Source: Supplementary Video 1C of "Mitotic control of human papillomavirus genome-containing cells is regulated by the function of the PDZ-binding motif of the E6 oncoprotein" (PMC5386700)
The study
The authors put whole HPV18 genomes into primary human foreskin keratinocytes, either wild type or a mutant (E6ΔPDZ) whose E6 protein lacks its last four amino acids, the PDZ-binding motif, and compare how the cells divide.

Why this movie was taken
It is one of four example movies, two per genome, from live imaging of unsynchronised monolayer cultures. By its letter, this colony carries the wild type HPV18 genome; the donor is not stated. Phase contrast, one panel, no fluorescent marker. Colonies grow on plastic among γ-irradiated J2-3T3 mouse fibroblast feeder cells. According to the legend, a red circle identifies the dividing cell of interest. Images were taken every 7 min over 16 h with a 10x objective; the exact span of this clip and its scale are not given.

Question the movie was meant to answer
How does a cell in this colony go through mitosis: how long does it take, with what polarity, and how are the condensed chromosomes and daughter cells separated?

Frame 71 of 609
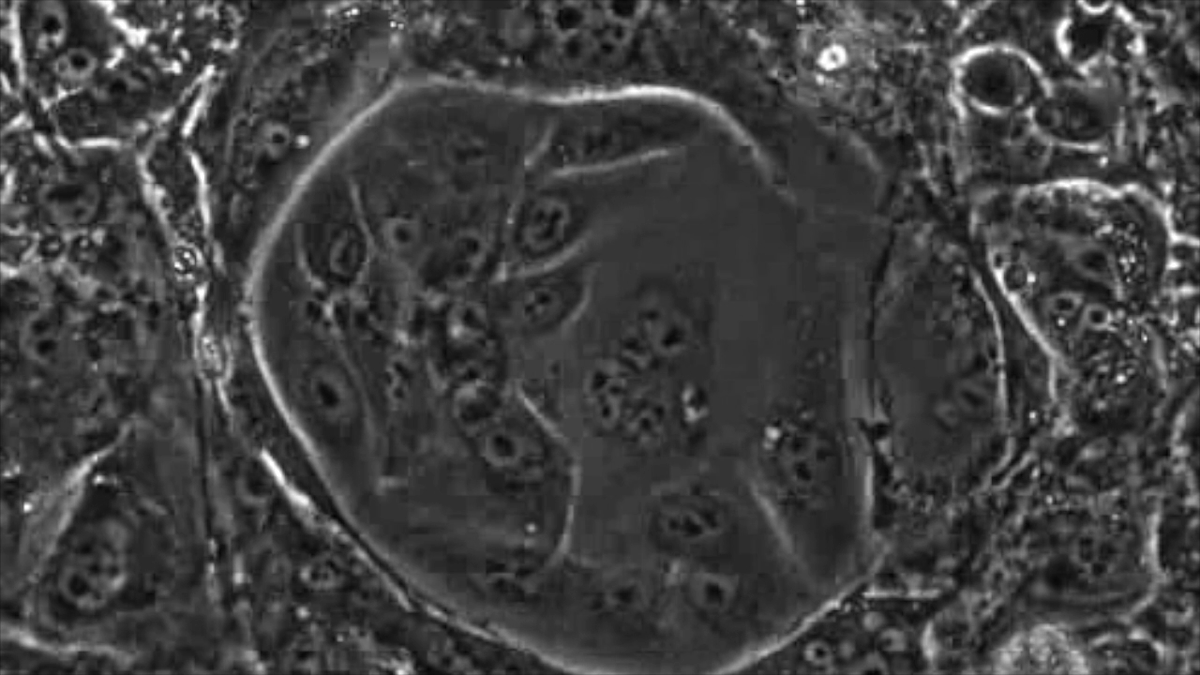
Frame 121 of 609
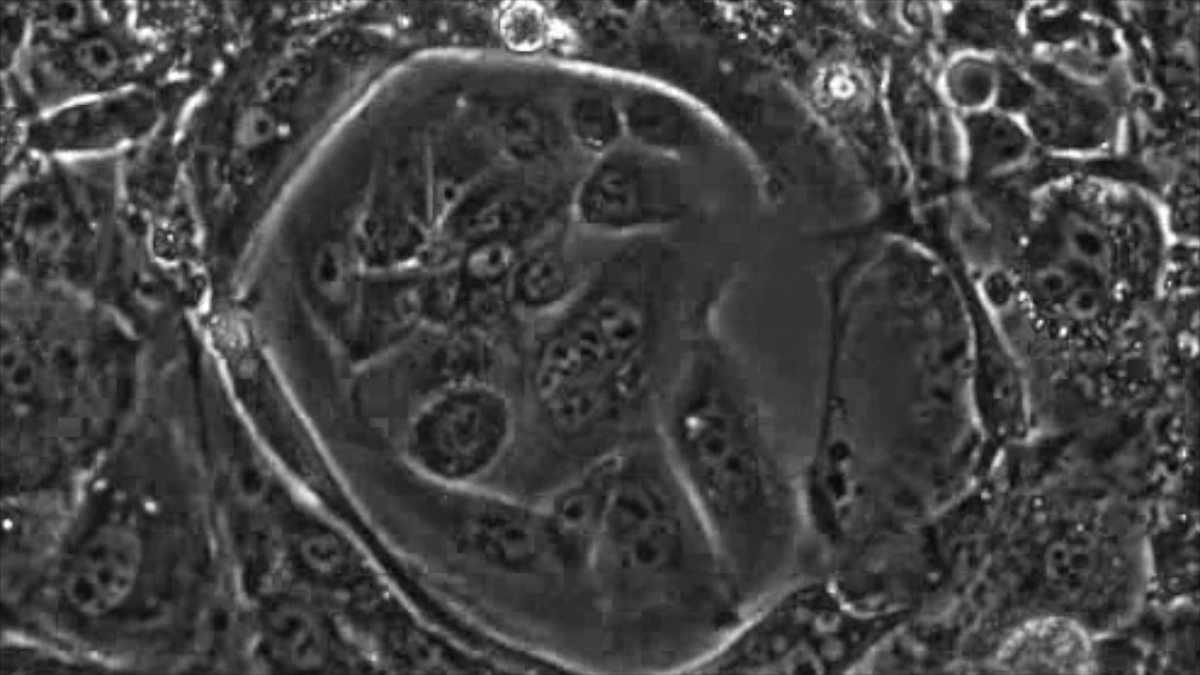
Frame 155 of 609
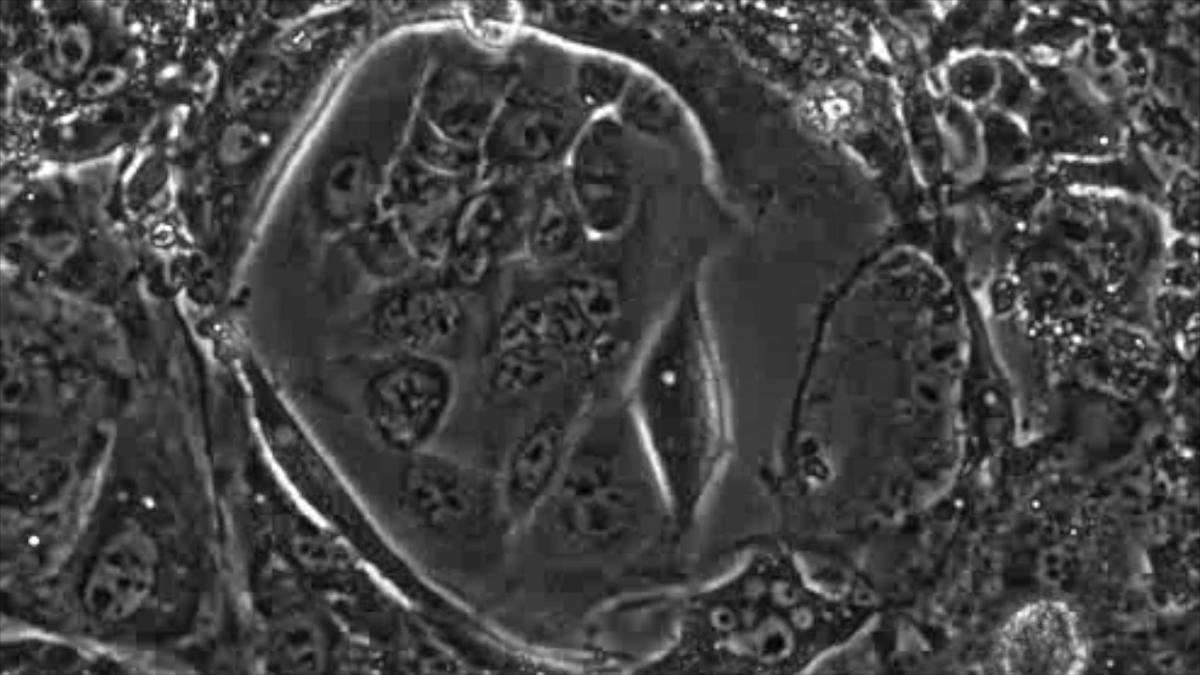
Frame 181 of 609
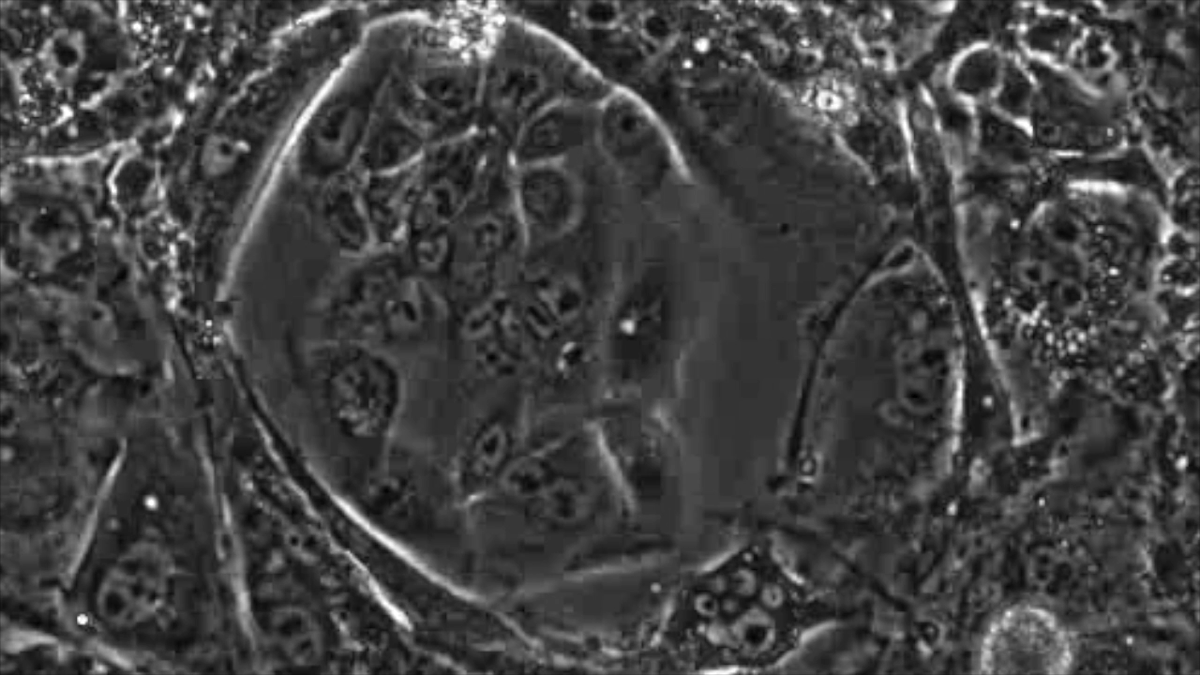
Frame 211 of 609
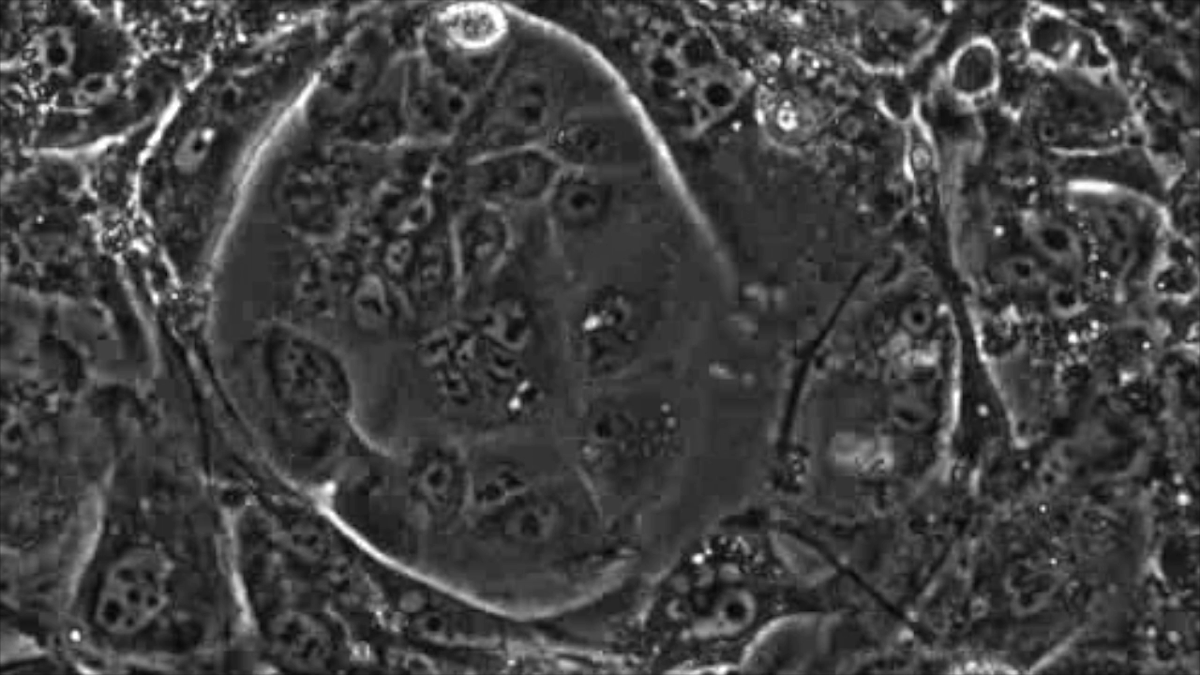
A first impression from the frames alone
The colony appears to turn slowly clockwise as a unit, rather than only translating. Frames show: the mottled-nucleus cell climbs one flank, the crowded small-cell group shifts across the top to the opposite flank, the notch slides down that flank, and the late refractile cell at the lower margin drifts back toward the first flank. These movements share one sense of rotation. Distant feeder borders stay nearly fixed, so a turning stage is unlikely. The notes described pushing, streaming and reversal, but not rotation. Established knowledge: confined epithelial islands and small keratinocyte colonies can rotate. Inference: junctions and a surrounding feeder ring may convert cell crawling into collective rotation.

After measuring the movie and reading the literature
Virus-carrying skin-cell colony slowly rotates, with one reversal
In one colony of human skin cells carrying HPV18, the cells together turned roughly 75-80 degrees clockwise on screen over about 12-14 hours, with one short reversal of about an hour and a half, while also sliding past one another.

What is not tested comes first. This movie cannot show why the colony turns: there is no junction or myosin inhibition, no feeder-free case and too few colonies. What follows is about motion in one colony.

A small island of HPV18-carrying human keratinocytes among feeder fibroblasts does rotate. The file holds 122 distinct images, about 14 h at the stated interval. With the colony's own drift removed, optical flow gives about 73 degrees clockwise on screen from frame 71, clockwise in 97 of 107 steps, and 70-75 degrees however far the outline is drawn in. Freshly seeded nuclei, kept only if they tracked back to their start, turned clockwise in 7 of 8 time windows, about 80 degrees net. Twelve long tracks all ended clockwise of where they began. Imposed test rotations are recovered with the right sign. Distant feeders on both sides do not co-rotate, so the stage did not turn.

The first reader's "as a unit" is too strong. In the eighth window, about frames 275-340, 22 of 26 points went anticlockwise, by about 6 degrees. The first hour barely turned, and the core sometimes turned against the rim. Even in the bouts, rotation explains a median of only 30-46% of internal motion; the rest is cells sliding past each other. The reversal falls as the colony's drift changes from left to right, but that happened once.

Tangential motion is fastest at the rim and decays into the feeders, as expected if the colony drags them. Yet on parts of the right flank the feeders outran the rim, so they may push too. The junction-and-confinement explanation is plausible and unproven.

Rotation recurs in 1 of 3 measurable movies, and only partly. The second wild-type colony did not turn over its first 16 tracked steps, then turned about 14 degrees clockwise, 29 of 34 points agreeing. Two E6ΔPDZ colonies turned under 3 degrees by flow. This says nothing firm about genotype or handedness.

The source paper scores mitoses from these movies and does not mention colony motion in the searched text, Figures 1-2 or the supplement. Rotation of small epithelial colonies is known: freely expanding T84 colonies do it (PMC9943890), and a cited, unopened 2015 title reports it for paired human keratinocytes. What remains new is the setting and the interrupted, non-rigid course.

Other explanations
1. Stage rotation: excluded, 2 of 2 distant feeder strips turn the other way; <0.01. 2. Translation alone: excluded, mean motion is removed in flow and tracks; <0.02. 3. Mistaken cell identity: short-window forward-backward tracks agree with identity-free flow; <0.03 for the net turn, though single long tracks could have slipped. 4. Feeders drive or wedge the colony: late lower-right feeders moved 4.1-4.3 px/step against 2.6 inside the rim, early upper-right 2.4-2.5 against 0.6, and the large-nucleolus feeder travelled about 290 px in 45 steps. A contribution is likely; main driver about 0.17. 5. Unrelated streams, growth and division adding to net curl: rotation explains under half the motion, but the sign holds in 7 of 8 windows; about 0.1.

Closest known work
Nearest opened: PMC9943890 (passages). Small round freely expanding T84 colonies rotate like discs, either sense, persistently, outer cells faster. Same: unpatterned small epithelial colony, rotation, faster rim. Differs: colon carcinoma line, no HPV; here motion is not disc-like and reverses once. PMC6904747 (passages opened): optical flow of human keratinocyte colonies on 3T3-J2 feeders; speed, with no rotation in the passages read; it cites Tate 2015, 'Rotation is the primary motion of paired human epidermal keratinocytes' (title only, not opened). PMC4686989 (abstract only): model of coherent rotation under confinement. PMC8979454 (passages): HPV16 E6 colonies displace neighbours; no rotation found. PMC8128884, PMC3628097, PMC8514984 (passages): keratinocyte motion or colony shape, no rotation found. Left as new: only the setting, a many-celled HPV18 keratinocyte colony on feeders, and its interrupted, non-rigid turning.

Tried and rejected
Phase correlation of feeder strips for drift disagreed between strips because feeders move; median background flow used instead. Angle between two bright dots barely changed over frames 211-441; this goes against rigid turning there, but dot ownership is unclear. Rigid-disc reading rejected. WT-versus-mutant difference and preferred handedness rejected as untestable. Feeder track before frame 211 left the image and was discarded. One tracking script returned no output and was rerun in two parts. Outlines are hand-drawn at 12 times and the colony top is cropped from the middle of the movie on; tested by insetting.

